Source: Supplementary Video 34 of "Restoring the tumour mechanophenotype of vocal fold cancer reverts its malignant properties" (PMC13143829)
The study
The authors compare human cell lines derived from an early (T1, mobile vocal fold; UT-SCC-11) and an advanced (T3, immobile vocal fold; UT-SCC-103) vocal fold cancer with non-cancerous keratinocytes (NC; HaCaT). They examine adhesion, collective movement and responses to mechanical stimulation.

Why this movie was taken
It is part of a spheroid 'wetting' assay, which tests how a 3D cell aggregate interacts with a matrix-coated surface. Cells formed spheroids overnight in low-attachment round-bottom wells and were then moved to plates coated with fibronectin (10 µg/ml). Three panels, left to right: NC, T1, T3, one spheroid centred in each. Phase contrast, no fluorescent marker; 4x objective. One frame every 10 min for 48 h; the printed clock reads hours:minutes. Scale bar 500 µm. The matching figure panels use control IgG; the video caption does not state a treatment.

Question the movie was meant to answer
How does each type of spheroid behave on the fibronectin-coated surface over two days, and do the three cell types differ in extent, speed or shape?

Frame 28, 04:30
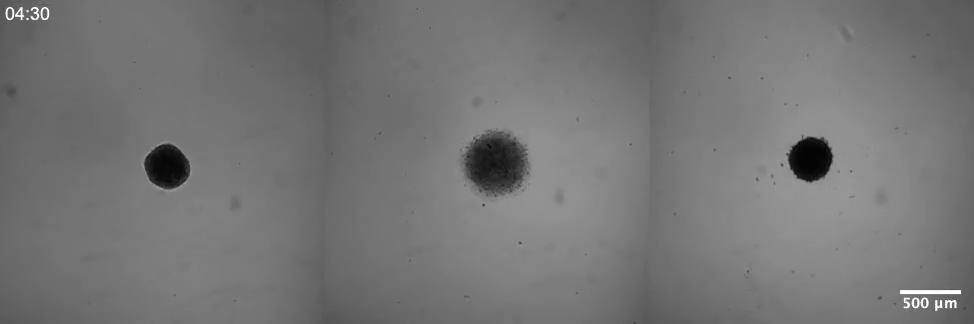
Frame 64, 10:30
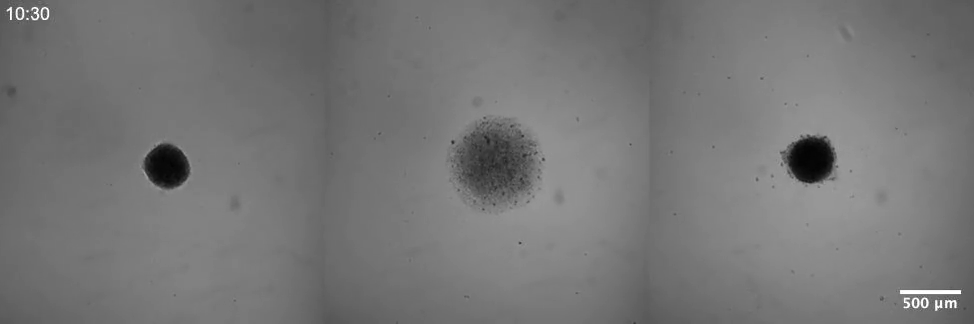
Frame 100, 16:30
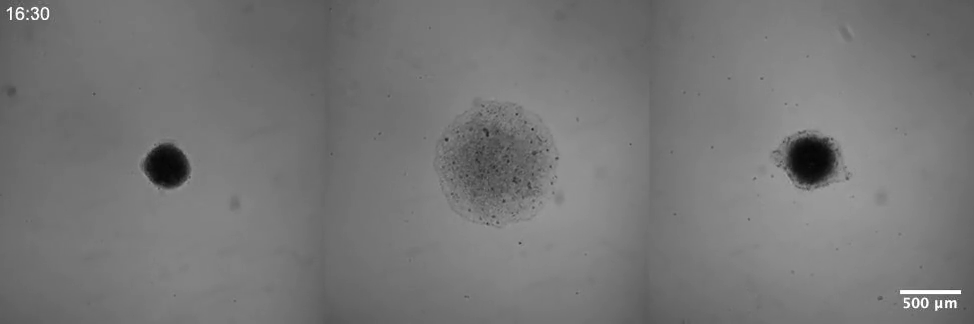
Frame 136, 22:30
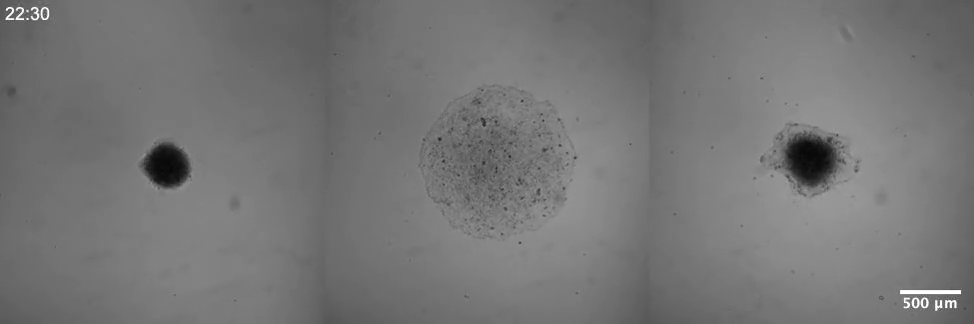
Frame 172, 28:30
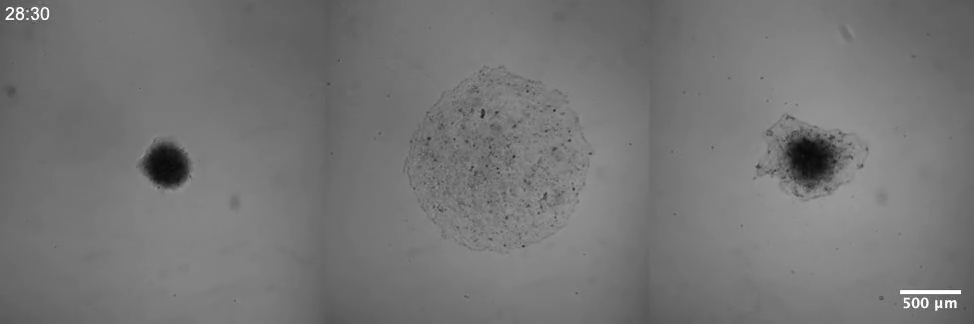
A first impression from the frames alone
T1 has a near-constant front speed while the interior stretches almost uniformly. Seen: diameter rises almost linearly from about 550 µm (04:30) to 2,170 µm (48:00), with the edge speed falling only from about 20 to 15 µm/h after the mound has gone. Two separate interior clumps, toward opposite sides of the sheet, keep nearly the same fraction of the edge radius over about 30 h. Inference: if the edge speed is fixed and strain is shared evenly, the strain rate falls roughly as 1/radius. Cells would then be pulled less rapidly as the sheet grows, with no sign of the front being limited by supply. Mean thickness if volume were conserved falls to about 9 µm, so flattening, growth or both must be involved. Viscous droplet-like wetting would be expected to slow more strongly.

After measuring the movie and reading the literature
Cancer cell sheet stretches evenly as it spreads
In one filmed ball of early vocal fold cancer cells, the edge advanced at an almost steady but slightly slowing pace over two days, while the visible spots inside moved apart almost like marks on an evenly stretched rubber disc.

The interior result rests on one spheroid, and its cause was not tested: no cell counts, traction, thickness or division block are available.

The T1 spheroid flattens into a round sheet over two days. Its edge moves out at about 17-19 µm/h for most of the movie and slows to about 15 at the end. Over the full record a straight line fits radius far better than a square-root law (6 v 31 µm error), but the slowing is real, and after 24 h alone the two laws are hard to separate. Replicate means in Fig. 3k, read by eye, give similar radius gains on both days, so near-linear edge spreading is probably not peculiar to this spheroid.

In image velocimetry checked on synthetic dilations, outward velocity is proportional to distance from the centre. Strain varies by 10% or less across the outer annuli in 36 of 40 hourly measurements. Of 46 spots, 38 could be followed for 34 h; group medians nearly keep their fraction of the edge radius, and one even stretch of about 2.3-fold explains 95% of the displacement variance. It is not perfect: residuals reach about 93 µm, bulk strain runs ahead of the edge before about 34 h, and the sparse spots cannot show whether individual cells swap neighbours. T3, measured the same way, has an almost still core, though its outer zone is also fairly uniform.

The interpretation needs trimming. Strain rate falls from about 5 to 1.3% per hour, but more slowly than 1/radius before 24 h and more steeply after. Early areal expansion (7-hour doubling) is too fast for division and must draw on thinning of the mound; late expansion (27-hour doubling) could be largely division. The central optical excess vanishes at about 36-40 h as the front slows, so a supply limit cannot be dismissed. Summed optical density barely changes while area grows about eightfold, which favours thinning, but it is not a mass measurement, and the outer ring thins less than even stretch alone predicts. The spots may also lie in an upper layer.

The simplest account is cohesive, migration-driven spreading with shared strain (about 60%, inferred). The paper states 'uniform radial velocity consistent with the flocking solid mode' and plots area at three times; the interior field was not found in it. MDCK sheets already show constant edge speed, its 1/radius consequence and near-linear radial displacement. Breast spheroids instead show constant area rate and boundary-peaked velocity. What remains new is the combination in a wetting cancer spheroid. Nuclear tracking in replicates with division blocked and thickness measured would decide it.

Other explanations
1) Passive or area-limited wetting (R^2 linear in t): disfavoured over the full record (rms 31 v 6 µm) and by Fig. 3k; not firmly excluded after 24 h alone (about 10%). 2) Division-driven uniform growth: bulk areal rate 10%/h at 8 h (7 h doubling) is far above plausible division; 2.6%/h at 44 h (27 h doubling) could be largely division. Sole driver early: under 3%; important late: about 50%. Division rate was not measured: the crude covered-area doubling of 44 h in single-cell T1 is not one. 3) Thinning of a multilayer reservoir: probably concurrent. Summed optical density stays at 2,832-3,222 from 4.5 to 44 h while area grows about 8-fold; centre OD falls 1.6 to 0.08. But phase contrast OD is not mass and the early core is probably saturated. Outer-annulus OD falls only from 0.099 to 0.065 over 8-24 h, much less than uniform thinning without supply would give, so layers or supply must differ from pure homologous thinning. 4) Tracers are loose or dead cells on an upper layer while basal flow differs: not excluded, mostly before about 32 h; survival selection (8 of 46 lost) adds to it (about 25%). 5) Segmentation, drift or scale artefact: several thresholds, static debris and the dilation control speak against it (under 3%).

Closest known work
Nearest: PMC7498264 (opened, passages): MDCK sheets with constant, size-independent edge speed of about 30 µm/h, relative area growth as perimeter/area (1/R), radial displacement roughly linear from centre to edge. Same: near-constant front, the 1/R argument, near-linear radial displacement. Differs: flat MDCK sheets with a tissue-wide vortex; here a human cancer spheroid with almost no net rotation (median 2 degrees over 34 h). PMC11908352 (opened, passages): MCF10DCIS spheroids with roughly constant dA/dt, a velocity peak near the boundary and a melting core: same assay, different time law and profile. PMC12442610 (opened, passages): RAB5A breast spheroids, area exponent about 1 then falling, velocity gradient from core to front. What is left as new: the combination, in a wetting cancer spheroid, of near-linear radius with near-uniform interior stretch. Older aggregate-spreading and active-wetting theory papers were not found in the open search, so precedents may exist there.

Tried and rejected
A first texture mask caught static debris and over-reached; replaced by a debris-resistant median polar edge. The polar edge gives 8-11 µm/h at 4-8 h because of halo and debris, whereas the intensity edge gives about 16 µm/h; the 4-8 h polar value was not used. The spot tracker moved in whole pixels per 30 min, so very slow central spots are biased to look still; PIV, with subpixel fits, carries the claim there. Neighbour retention uses 38 sparse spots and cannot show cell-level rearrangement. The first reader's two clumps were not re-identified individually. The last OD value (47.5 h, 3,434) jumps and was not used; cause not checked. The T1 monolayer movie has many repeated stored frames; only moving steps are informative, with strain of -0.25 to 0.9% per step. Division rate from single-cell movies is too crude. The 9 µm thickness was not measured.

